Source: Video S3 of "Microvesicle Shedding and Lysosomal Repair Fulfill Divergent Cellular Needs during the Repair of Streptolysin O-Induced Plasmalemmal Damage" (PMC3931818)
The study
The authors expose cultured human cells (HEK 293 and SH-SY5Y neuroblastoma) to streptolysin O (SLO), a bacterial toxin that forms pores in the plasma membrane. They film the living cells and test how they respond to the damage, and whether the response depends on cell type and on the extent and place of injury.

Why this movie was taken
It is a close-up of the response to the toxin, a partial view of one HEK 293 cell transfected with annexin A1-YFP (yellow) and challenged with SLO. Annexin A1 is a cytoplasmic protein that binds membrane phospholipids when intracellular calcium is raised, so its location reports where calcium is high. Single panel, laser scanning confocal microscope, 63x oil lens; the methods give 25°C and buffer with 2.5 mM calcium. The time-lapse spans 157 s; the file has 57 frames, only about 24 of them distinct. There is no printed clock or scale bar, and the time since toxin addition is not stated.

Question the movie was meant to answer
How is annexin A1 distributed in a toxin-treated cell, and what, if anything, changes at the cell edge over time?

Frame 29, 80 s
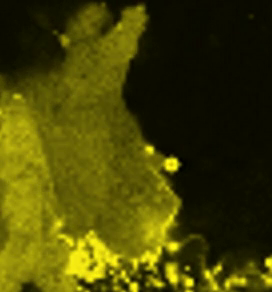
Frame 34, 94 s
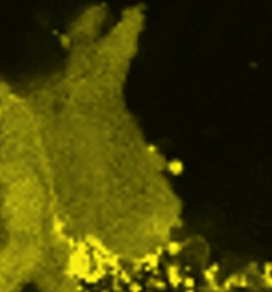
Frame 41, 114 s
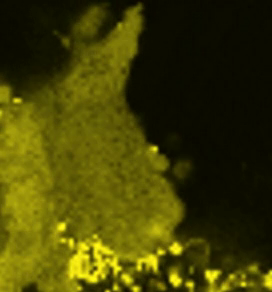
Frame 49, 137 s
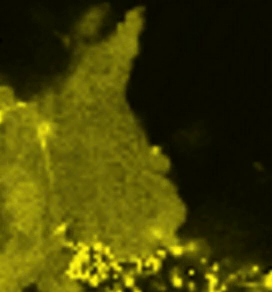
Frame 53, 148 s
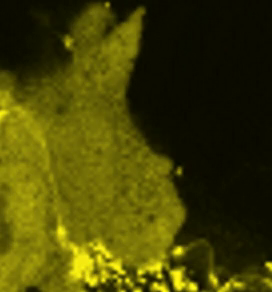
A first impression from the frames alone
Two annexin episodes in the same cell seem to start at opposite ends of the contact. Frames: in the first episode (83-94 s) annexin A1 gathers first at the lower end of the contact, beside the patchwork. By 88 s the line is thickest there, and by 94 s it runs thinly up to the upper edge. In the second episode a rounded patch at the upper contact enriches first (128 s), a short line hangs below it at 137 s, and the full contact is lined by 143 s together with a thick upper-edge band. Knowledge: annexin A1 binds membrane reversibly as calcium rises. Inference: the cell may suffer two separate breaches at different sites, with calcium spreading along the contact within seconds, rather than one wound reopening. The notes describe both episodes but not their reversed direction. Sparse frames and focal drift limit the reading of direction.

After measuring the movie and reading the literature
Toxin-hit cell responds twice, second time top-first
One toxin-treated human cell twice moved its calcium-sensing protein annexin A1 from the cytoplasm to the membrane and recovered: the second time clearly from its upper end, the first time almost everywhere at once with a slight lead at the lower end and with its neighbour reacting too.

The claim needs three tests: calcium, membrane ownership of the line, and finer timing. None can be run on these files, and the nearest substitute came out partly against the claim.

Annexin A1 leaves the cytoplasm for the membrane when calcium is high and returns when it falls (source paper). The first reader saw this twice at the border of two touching cells, apparently from opposite ends. Two episodes in one left cell (1 of 1 cell, 1 recording) are real. The second is plainly top-first: a round patch at the upper corner, then a short line, then a full line and thick band; cytoplasm at the top falls to 0.84 while the tail is still 0.99, and the tail follows a scan or more later.

The first is less clear. The low end of the contact is brightest at 88 s (45 grey levels, upper contact 9), but the upper edge had already risen slightly at 80 s when the low end had not. In Video S10, of which this close-up is a crop, the whole left cell is visible: tail and top both start to fall in the same scan (0.86 and 0.94) and are equal in the next (0.78 and 0.79). The tail leads by less than one scan of about 6 s. The tail is also outside the close-up, and cytoplasm beside the low contact did not fall.

The main cell reacts too in the first episode: its free right rim lights up at 80 and 88 s and its cytoplasm dips to 0.93, one scan ahead of the left cell, and it does nothing in the second. So the low contact line probably mixes two membranes, and the first episode may be one event shared by two cells rather than a wound at the left cell's low end.

Focus drifts and is reset between 143 and 148 s, which spoils the end of episode 2 but neither onset; the nucleus stays flat. Two weak dips elsewhere in S10 are not top-led. A census that finds the known events also finds small ones in the toxin-free control, so it gives no specificity. No independent pair repeats the finding.

The paper prints this field in Fig. 3 at times that miss both flashes, and shows single reversible episodes in other cells in Figs 4B and 5. What is left as new is a repeat in one cell body with a different spatial start, resting on two episodes. Two breaches at opposite ends remain possible, about one in three.

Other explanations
1) Two-cell line: the low line in episode 1 is largely main-cell membrane, which would make the contact a poor guide to the left cell's starting point. For: main rim and cytoplasm change at 80-88 s and not at 143 s, and low left-side cytoplasm in S3 does not fall. Against as a full account: the left tail falls to 0.78. About 60% as contributor. 2) Shared trigger for episode 1 (coupling or contents of lysed neighbours, no separate wound in each cell): about 35%; untested. 3) Episode 1 simultaneous along the left cell, apparent lead from scan timing or local thickness: about 40%; both ends fall in one scan. 4) Focal drift or tilt: real, but both onsets precede the refocus step and the nucleus is flat; about 10%. 5) One wound reopening: not excluded if episode 1 had no single site; about 20%. 6) Repeated frames: exact duplicates, removed; under 3%. The rivals overlap and need not sum to one.

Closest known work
Nearest, opened: PMC3931818 (the source). Same: annexin A1 goes to the membrane and returns in HEK 293 cells after SLO, locally (Figs 4B, 5), and a wave in a neurite stops before the cell body. Left as new: a second episode in the same cell body within about 45 s, top-first, and a first one shared with the touching cell. PMC6420883 (review, opened by keyword): reversible annexin translocation after pore formation; no repeated episodes with direction in the passages read. PMC12847973 (opened by keyword): live annexin A2 and A6 after SLO and other toxins; no direction in the passages read. PMC8926344, PMC11398502, PMC8260682: abstracts or openings only.

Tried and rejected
My first version called the reversal 80% likely; it used a running baseline that episode 2 contaminates. With a fixed baseline both ends fall in the same scan in episode 1, so this was lowered. Also rejected: treating the contact line as left-cell membrane only; focus drift as cause of both onsets; S10 as an independent repeat. A check census missed the known events and is unused; a check census finds them but also gives events in the control. Coarse contact boxes in S10 did not show the line. Template search was ambiguous, settled in a check.

